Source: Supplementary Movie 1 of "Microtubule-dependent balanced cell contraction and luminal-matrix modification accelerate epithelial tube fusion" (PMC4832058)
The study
The authors film living Drosophila embryos to ask how the tip cells of tracheal branches (fusion cells, FCs) connect separate tubes into a network, looking at the cytoskeleton, cell adhesion, cell shape and secretion.

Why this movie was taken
It is part of the basic description of dorsal branches in otherwise unperturbed embryos. The F-actin marker GFP-moesin (one channel, shown in grey; brighter means more marker) is expressed in FCs and the peripheral amnioserosa (pAs) by esg_FC-Gal4, and in the epidermis by sqh-GFP-moe. All these tissues therefore share the same grey signal, and none is labelled in the frames. F-actin-rich denticles on the apical epidermal surface also carry signal. Top panel: dorsal view. Bottom panel: stacked x-z (transverse) section of the boxed area of the dorsal view. Confocal time-lapse, 58 frames; the printed clock (h:min:s) runs from 0:00:00 to 2:51:00, about 3 min per frame if evenly spaced. Scale bar 10 µm. Exact embryo stage is not stated.

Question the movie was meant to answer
How do the shape, F-actin protrusions and position of the FCs change over time, and how do they relate to the overlying epidermis?

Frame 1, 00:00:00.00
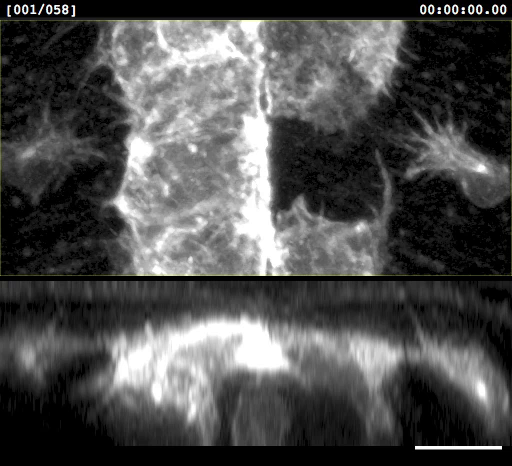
Two tracheal dorsal branches, one from each side of the embryo, are converging on the dorsal midline beneath the epidermis, each led by a fusion cell (FC). In other work, FGF (Branchless) drives branch outgrowth, although Escargot damps FGF signalling in the FCs themselves (PMC5117212); the FCs then meet, build an E-cadherin contact and lay an actin and microtubule track that prefigures the joined lumen, as described in the dorsal trunk (PMC5028017). GFP-moesin binds F-actin, so this movie can follow FC protrusions, shape and depth relative to the epidermis, though not lumen or adhesion directly.

At present the FCs are still apart, their leading protrusions separated by roughly 34 µm. The right FC is clearly polarized, fanning filopodia several micrometres long toward the midline, with a compact F-actin focus behind them, perhaps near its junction with the stalk cell. It also sends one thin process up toward the epidermis. The dimmer left FC also bears filopodia. Between them lies a strongly labelled sheet, about as wide as the FC spacing and probably peripheral amnioserosa (pA), with fine protrusions along its margins and a gap in its right half that exposes the weaker epidermal signal. The intense midline lies at sheet depth, below a faint, unbroken epidermal band, so it is probably where the left and right pA rows meet rather than the epidermal seam. In transverse section the sheet arches dorsally and the right FC slopes up along its flank. The shared marker makes these assignments provisional.

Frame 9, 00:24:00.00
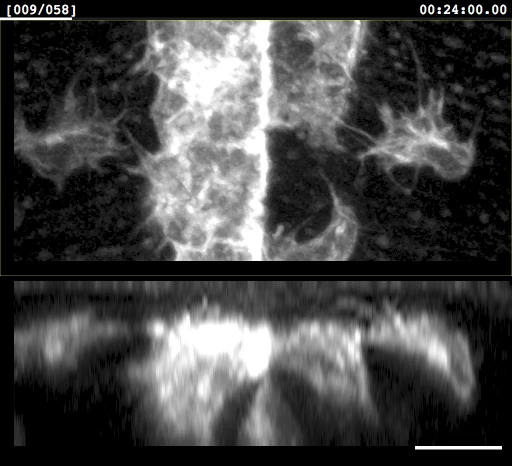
The two fusion cells are migrating toward the midline behind a shrinking internal sheet. Each FC has advanced roughly 3–4 µm in 24 min, while the probable pA sheet has narrowed from about 32 to 24 µm and its arch has flattened, sinking at the midline by about 1 µm, so its cells are probably contracting or packing inward. The FCs' thin filopodia now appear to reach the sheet's edges, which send out protrusions of their own. The pAs may thus offer a substrate or pull, although crawling by the FCs alone could explain the advance.

The right FC's forward fan has become a broader F-actin network with protrusions on several sides, suggesting wider exploration. In section the cell still slopes inward. A thin process from its leading part rises to the epidermal band at 0:18–0:21, leaving only shorter spikes by 0:24, so this FC already probes its overlying tissue while far from its partner. The band is dominated by apical F-actin, including denticles, so where the basal epidermal surface lies in the dim zone below cannot be told. The FCs have not met.

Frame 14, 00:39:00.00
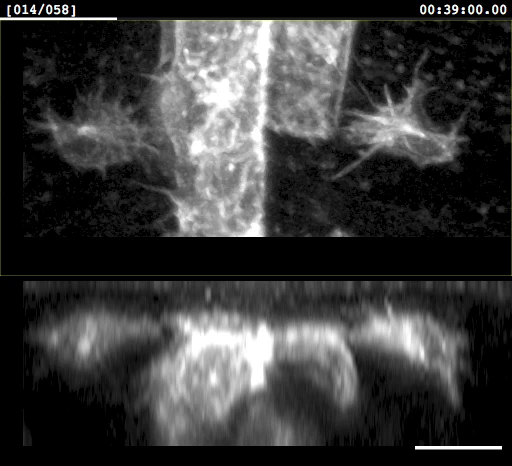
The fusion cells and the edges of the pA sheet are now moving inward together. At FC depth the FC tips have gone from about 27 to 22 µm apart while the sheet between them has narrowed by a similar amount, from about 25 to 20 µm, and a thin dim cleft still separates tip from sheet on each side. In dorsal view the sheet narrows by only 2–3 µm, probably because its deeper flanks are included, so the filopodia overlap its margin. Such matched movement fits either FC crawling that follows the retreating pAs or pull through the protrusive contacts.

The right FC is spikier, and one straight filopodium, about 6 µm long and slanting into the gap, has lasted about 9 min, so it may be stabilized by adhesion. A thin spike still rises toward the epidermis in section.

The pAs are probably still contracting and internalizing. The right lateral margin has straightened, the lobe beyond the gap has retracted almost out of the field, and in section the right flank curls downward below the FC tip. The FC may therefore pass over the sheet, between it and the epidermis.

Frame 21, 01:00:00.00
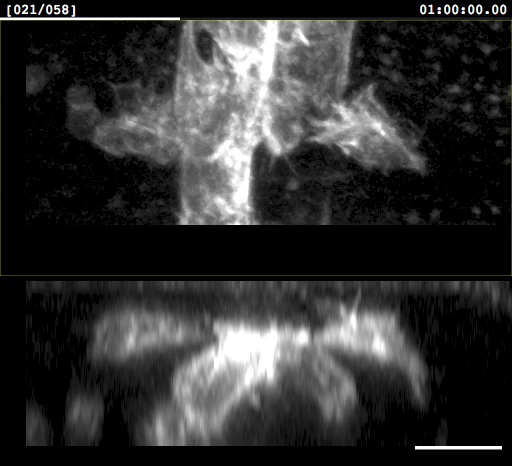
The fusion cells are closing on the midline above the pA flanks. In section their tips have gone from about 22 to 12 µm apart, mostly after about 48 min, and their rears have followed, so whole cells are moving rather than only stretching. The superficial pA crown has narrowed in step, while its flanks still spread below the FCs. This supports passage over the sheet, and because the tips stay close to the crown's edges, pA pull and FC crawling that displaces or follows the pAs both remain possible.

The right pA margin changes from a smooth, actin-lined edge to a protrusive fringe, which strands from the right FC seem to meet by 54 min, suggesting active contact. The long slanting filopodium has disappeared, so it was not lastingly anchored. Meanwhile, an upright process from the right FC reaches into the epidermal band at 45–48 min. A second one bends toward the midline at 57 min and stands up to the band at 1:00, so the cell repeatedly probes the overlying tissue. Rounded, weakly labelled cells pass behind and below the left FC from about 48 min; they are possibly haemocytes or shed amnioserosa. The FCs have not met.

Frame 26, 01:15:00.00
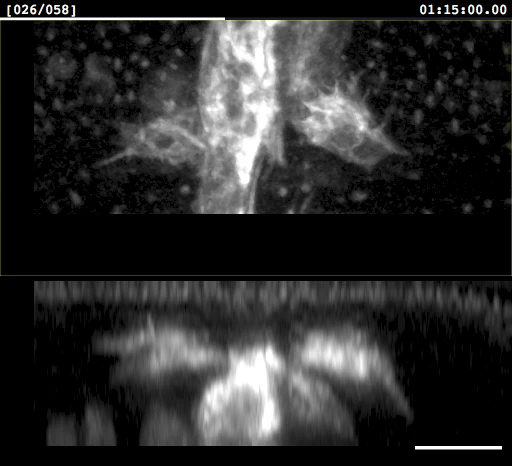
The pAs are clearing the path ahead of the fusion cells by contracting and sinking. Their superficial crown shrinks from about 11 to 6 µm wide in section and drops roughly 1–2 µm further below the epidermis, while the right flank fades from the dorsal view and persists as a deeper, dimmer arm below the FC. The pAs are therefore probably internalizing unevenly, the right side first.

The FCs keep advancing, with tips about 8–9 µm apart (previously 12), but they have not met. A gap of about 2 µm now separates the right FC from the crown, so tight towing at this point is unlikely there; its medial filopodial fringe favours crawling, although deeper contacts could still pull. The left FC still touches the sheet.

The right FC's dorsal spike thickens at 1:03, tilts toward the midline and is gone by 1:09. A similar spike then rises from the left FC by 1:15, so both cells probably probe toward the epidermis transiently. The left FC also extends a thin rear process, possibly a trailing adhesion.

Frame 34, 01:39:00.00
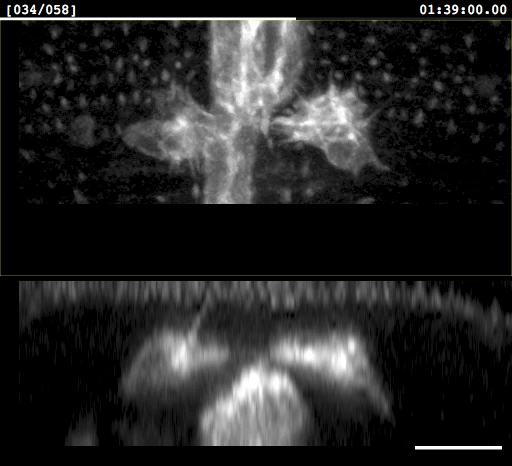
The fusion cells are probing the overlying epidermis with long protrusions while the pAs drop out of their way. An upright process from the left FC reaches the epidermal band at 1:18, then the right FC extends a slanting one toward the midline that reaches the band by 1:27, thickens by 1:30 and lasts until about 1:33. By 1:36 only faint, broken patches remain along that path, either a thinned process or retraction remnants, while a stout upright spike rises from the right FC's body. By 1:39 another process from the left FC spans the space. Earlier contacts came mainly from the right cell; now both cells reach the band, perhaps for traction or guidance, though the marker shows neither force nor adhesion.

FC tips close unevenly from about 9 to 5 µm apart, with the largest step after 1:36, when both fronts extend. The left FC's compact F-actin focus, built up since about 1:21, spreads into that advance, suggesting protrusive remodelling. It has also lost its thin rear process.

The pA crown sinks about 2 µm further, so its top now lies below the FCs' mid-depth, and its right arm merges into one deeper dome below both tips. Simple towing by the crown now looks less likely, although the right FC's filopodia still approach the pA margin. The FCs have not met.

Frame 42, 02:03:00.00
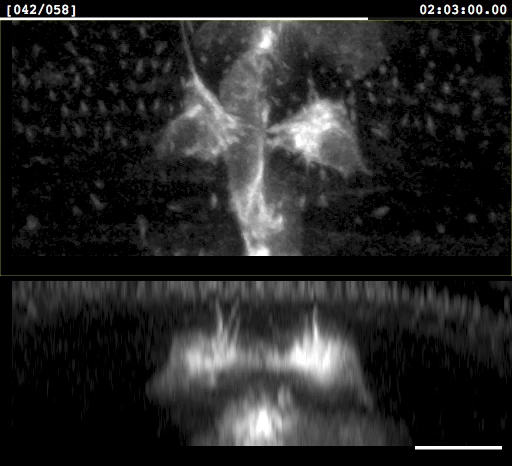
The two fusion cells appear to make first contact, through thin protrusions. Their tips stay roughly 4 µm apart until 2:00, while their rears draw in (outer span about 27 to 22 µm), so the cells mainly shorten and bring up their bodies. By 2:03 fine strands from the left FC reach the right FC's tip, and a dim F-actin bridge spans the gap in section. An E-cadherin contact may be starting there, but this marker cannot show adhesion.

From about 1:51 both FCs carry dorsal spikes at once, sometimes more than one per cell and mostly reaching close to or touching the epidermal band, where earlier processes usually stood singly. Individual spikes change position between frames, so sustained traction is possible but repeated probing fits as well. The right FC's spread filopodia condense into a tapered front. The left FC grows a long process along the body axis from about 1:48, continuous with an actin bundle running to its front.

The pAs narrow and sink about 3 µm further, leaving a dark space below the FCs in section; overlap in dorsal view is therefore largely projection, and direct pA pull at this stage is unlikely.

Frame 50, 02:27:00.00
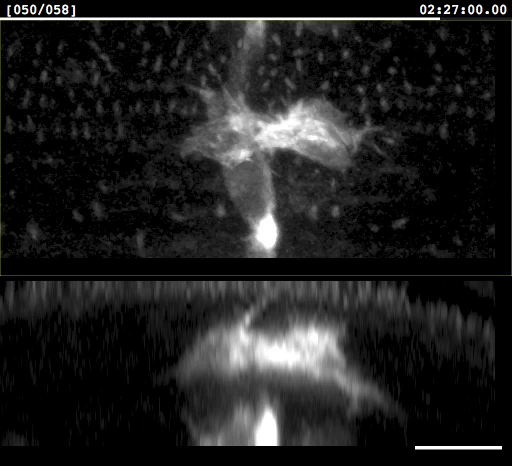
The fusion cells have turned their filopodial meeting into a broad cell-cell contact. By 2:12 their tapered fronts meet at a point about 1 µm wide. The bridge thickens through 2:18, and by 2:27 they abut over roughly 4 µm, filling the notch between them in section. Their combined bodies shorten from about 22 to 19 µm, so adhesion and actomyosin tension are probably compacting them. E-cadherin presumably seals this junction. The right FC's brighter GFP-moesin still stops near the interface, giving no sign of cytoplasmic mixing. F-actin strands run toward it in that cell, perhaps an early track for lumen growth.

Dorsal spikes persist on both FCs until 2:18; afterwards one slanting process near the junction still reaches the epidermis, so any anchorage may now be focused there. The left FC's long body-axis process retracts by 2:24, while the right FC sprouts rear filopodia and a process sloping down along its branch, possibly pulled taut.

The pAs condense into an intense, narrow, deep focus, still separated from the FCs by a dark space.

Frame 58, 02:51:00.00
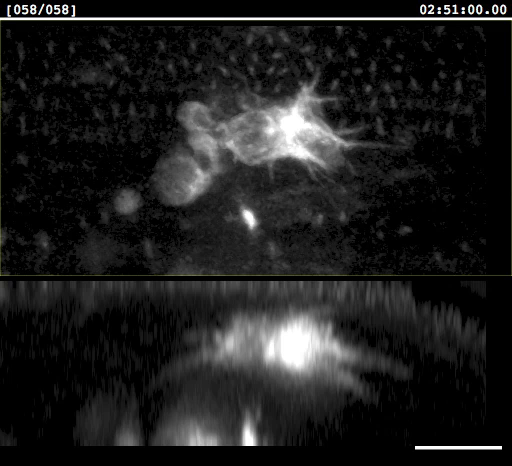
The joined fusion cells are compacting around their new contact and concentrating F-actin there. Their combined bodies shorten only a little further, from about 19 to 17 µm, nearly all by 2:36, partly because the left FC withdraws its outer fringe; later, adjoining round bodies blur that cell's edge. F-actin strands converge into a focus between the two cell outlines, strongest from about 2:40. This fits the F-actin track known to form at FC contacts and prefigure the joined lumen in the dorsal trunk (PMC5028017), or a contractile network, but neither an open lumen nor which cell owns the focus can be resolved.

Sustained anchorage to the epidermis now looks unlikely: the slanting process is gone by 2:36, another from the right FC reaches up around 2:39–2:42, and none clearly does by 2:51. The right FC still radiates long filopodia.

The midline pA strand disappears and a deep, oval pA body expands, then is replaced by 2:48 by a small fragment. Round bodies gather beside the left FC, probably dying amnioserosa or haemocytes carrying its debris. The amnioserosa is known to be internalized and to degenerate by apoptosis (PMC12402285), so the earlier condensation may have begun its breakdown.

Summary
Tracheal fusion cells (FCs) lead two dorsal branches to the midline and join them. FGF-driven branch outgrowth, E-cadherin contact, cytoskeletal remodelling and secretion are known from other work; this movie shows the F-actin-rich cell bodies and protrusions. At 0:00 the FC fronts lie about 34 µm apart, fanning filopodia toward a sheet that is probably peripheral amnioserosa (pA), its left and right rows meeting at the midline. Until about 1:00 the FC tips and the sheet's edges move inward together; crawling and pA pull both remain possible. From 1:00 to 1:39 the pAs sink from above to below the FCs' mid-depth, probably internalizing, and FC tips close from about 12 to 5 µm. Fine strands bridge the FCs at 2:03, tapered fronts meet by 2:12, and a contact about 4 µm broad has formed by 2:27. The joined bodies shorten from about 22 µm at first contact to 17 µm by 2:36, and F-actin concentrates between them. Lumen connection is not visible. The pAs leave only a small fragment and nearby round bodies.

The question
The movie answers this clearly for shape and position, and partly for the epidermal relationship. FCs change from spread, filopodia-rich migrating cells (0:00–0:39) to tapered cells meeting tip to tip (2:03–2:12), then a compact pair with a strong F-actin focus (2:42–2:51). Throughout, their bodies stay below the epidermal band. Dorsal processes probe that band almost from the start: single ones from the right FC reach it at 0:18–0:21, 0:45–0:48 and 1:00, and both FCs reach it in turn at 1:18–1:39. They are most numerous, on both cells at once, around contact (1:51–2:18). One slanting process remains at 2:27, and none clearly reaches the epidermis by 2:51. The band is mainly apical F-actin, so contact with the basal epidermal surface could be wider than seen. The shared marker and limited depth resolution cannot establish adhesion, traction or guidance.

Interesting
1. The FC pair shortens along the branch axis; rears draw in before contact, and shortening continues after it. This could pull the stalk cells and their lumens together. I am confident of the shortening; force is not visible here. The same study's movies support it: with dominant-negative myosin, FC junction spots approach but stall apart (Supplementary Movie 7), and of two branch pairs filmed after local laser illumination one closes and one stays apart (Supplementary Movie 6). Whether the shortening before contact uses the same machinery is open; early myosin inhibition would test it.

2. Epidermal contacts become more numerous and bilateral as the pAs sink, although single contacts occur earlier, so FCs may shift their grip from one substrate to another. The causal link is weak. Dorsal trunk cells extend tensile protrusions toward the matrix beneath the epidermis (PMC13260368), so FC spikes may likewise bear load. Separate FC, pA and epidermal labels, plus laser cutting of individual protrusions to measure recoil, would test it.

3. The left FC grows a long body-axis process at 1:48, continuous with an actin bundle running to its front, and retracts it by 2:24. It could be a temporary anchor or a sensory probe. I am confident it exists, but one example cannot show it is regular. Single-FC labelling across many embryos, with severing to measure recoil, would help.

